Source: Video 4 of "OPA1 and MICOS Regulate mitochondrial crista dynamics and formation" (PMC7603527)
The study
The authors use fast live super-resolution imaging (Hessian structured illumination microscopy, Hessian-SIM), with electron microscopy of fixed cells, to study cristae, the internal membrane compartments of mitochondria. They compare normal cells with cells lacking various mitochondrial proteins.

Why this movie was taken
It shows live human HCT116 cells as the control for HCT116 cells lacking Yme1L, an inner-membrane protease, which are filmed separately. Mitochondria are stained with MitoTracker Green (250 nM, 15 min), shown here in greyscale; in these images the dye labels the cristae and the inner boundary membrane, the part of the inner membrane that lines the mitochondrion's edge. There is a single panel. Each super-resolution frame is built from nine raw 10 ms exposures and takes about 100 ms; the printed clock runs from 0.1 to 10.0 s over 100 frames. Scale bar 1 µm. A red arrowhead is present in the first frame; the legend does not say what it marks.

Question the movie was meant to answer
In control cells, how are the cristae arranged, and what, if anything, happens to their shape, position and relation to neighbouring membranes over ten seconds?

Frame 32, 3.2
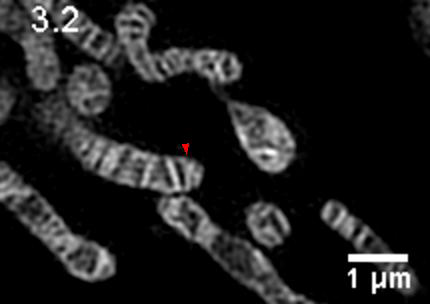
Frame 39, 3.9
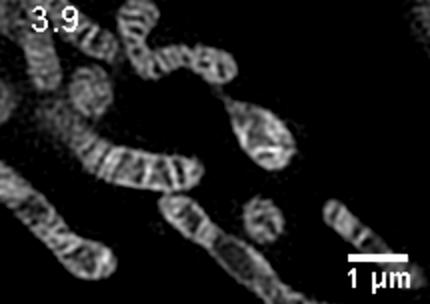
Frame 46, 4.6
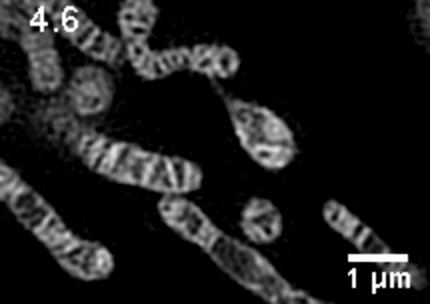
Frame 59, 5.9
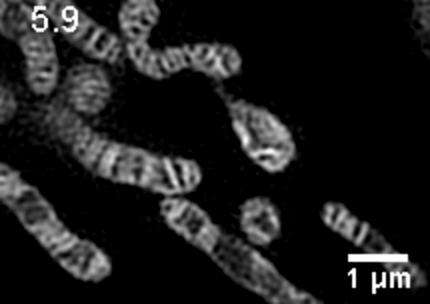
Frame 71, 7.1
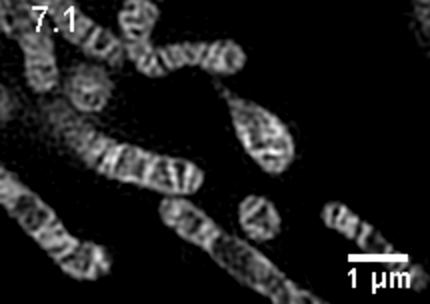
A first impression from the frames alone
A crista appears to pivot about an attachment sited at a mitochondrion-mitochondrion contact. Seen: the brightest crista repeatedly changes tilt, leaning at 3.2-4.3, 5.9 and 8.2-8.5 and more upright at 9.4-9.7. Its far end swings, while its foot stays close to where the slender neighbour's end touches, with faint signal bridging the two organelles in most frames. The notes describe unequal edge motion but do not link the quieter edge to this contact. Established: electron microscopy in other work describes cristae that align or become denser at inter-mitochondrial junctions. Inference: the contact may restrain the crista junction there, making the two ends of one fold mechanically unequal. This is a single case and could be coincidence.

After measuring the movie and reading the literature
Crista tilts, but contact does not anchor it
One inner-membrane fold in one mitochondrion changes its tilt over ten seconds, but the end beside the touching neighbour moves at least as much as the other end, so that contact is not a fixed pivot.

What cannot be said comes first: there is one crista at one contact in one cell, seen in a single optical plane. Whether contacts restrain cristae in general needs many contacts, volume imaging and junction and outer-membrane markers; none is available here. The cause of the motion is untested.

A crista is a fold of the mitochondrial inner membrane. The first reader proposed that this one swings about a quiet foot, held where a slender neighbour touches.

The tilt is real. Relative to the mitochondrion's outline the crista leans about 19 degrees at the start, 30-34 in the middle and 22 near the end; the lab frame agrees closely. It is mainly one slow lean and one return.

The quiet foot is not there. The contact-side end has SD 32 nm against 8 nm at the far end (26 against 16 in the lab frame), and tilt follows the foot (r=0.98; lab 0.87). The reversal should not be overstated: for frames 32-98 the bootstrap intervals include equality, and tracker-free centroids in the lab frame give almost equal ends (23-25 against 20-22 nm). The foot moves at least as much. The tracker does detect a planted foot hinge.

The contact also moves. The neighbour's end slides about 280 nm, and the foot does not follow the contact centre. Signal bridges the gap in all 100 frames, but ridges 250 nm apart with a trough at 0.55 of the peak do not show a physical link.

Does the neighbour carry the foot along? I first put their correlation (0.75) down to registration. That was wrong as a full account: correcting for angle, tip and centre leaves 0.91 registered and 0.81 lab, while the crista's far end gives about -0.3. But in frames 32-98 the lab value falls to 0.12, 10-frame differences give 0.22-0.25, and the next crista's end on the opposite side, away from the contact, correlates equally well in the lab frame (0.83). It is one slow shared drift, and may be coincidence.

Unequal ends occur without this contact in two of four other folds tracked, including an isolated tip crista in Video 2; the other two have nearly equal ends.

The source paper already shows cristae shifting within seconds and contacting across touching mitochondria, and scores control HCT116 crista events. Crista coordination at mitochondrial junctions is known from electron microscopy, which found such junctions practically absent in cultured cells. I read this as ordinary crista motion: anchoring unsupported, drag possible but weakly evidenced.

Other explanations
1. Contact anchors the foot (first reader): for, foot lies on average near the contact and the bridge is present in 100/100 frames; against, the foot is not the quieter end by any measure except a tie in lab-frame fast motion, tilt is carried by the foot, the contact slides, and a planted foot hinge is detected. A weak restraint is not excluded. About 3%.
2. Neighbour and foot move together (drag or shared push): for, foot against neighbour edge r=0.75 in the outline frame, and after regressing out angle, tip and centre 0.91 (registered) and 0.81 (lab), both p about 0 by circular shift; the same crista's far end is -0.37/-0.31 and the next crista's lower end 0.11/0.10. This speaks against my first idea that it is only registration error. Against: raw lab r=0.42 (p=0.34); in frames 32-98 the lab partial r is 0.12 (registered 0.58); 10-frame differences only 0.22-0.25; relative to the next crista's foot 0.52 (p=0.42); contact-centre r 0.10-0.12; and the wrong end of the next crista, away from the contact, correlates as strongly (lab 0.91, partial 0.83). So it rests on essentially one slow shared drift. About 14%.
3. Roll or focus change of a tilted sheet: possible, untestable in one plane; part of the favoured explanation.
4. SIM reconstruction artefact: last frames beaded, but the tilt change spans tens of frames and exceeds jitter (about 4 nm tracked; 7-10 nm independent peaks in most rows, 22 nm in one). About 5%.
5. Bridge as physical link: ridges about 250 nm apart, trough/peak 0.55; blur, out-of-focus membrane or a link cannot be told apart.

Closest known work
Nearest: PMC7603527 (source, opened): same dye, cells and method; seconds-scale crista motion and crista-crista contact between mitochondria. Left as new: only the end-by-end measurement of one crista at one contact, which is negative for anchoring.
PMC4332397 (opened, passages): cristae coordinated and more abundant at inter-mitochondrial junctions by EM; same place, but no motion of single cristae, and junctions 'practically inexistent in cultured cells'.
PMC6712041 (opened, passages): live STED in HeLa, unexpected level of crista movement; no contact link.
PMC10643176 (opened, passages): live STED, merging and splitting of cristae; no contact link.
PMC9106661 (search abstract only): myosin 19 tethering and crista structure; different mechanism.

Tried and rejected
My first account of the foot-neighbour correlation as registration error alone: tested by partial regression and withdrawn. Independent peaks and centroids instead of path tracking: same direction, much smaller difference in the lab frame. First Video 2 registration failed (tip jump) and was redone, where two outer rows hop to another crista and are excluded. Right-hand and lower-left HCT116 mitochondria were plotted but not tracked. Yme1L KO Video 5 was not opened.

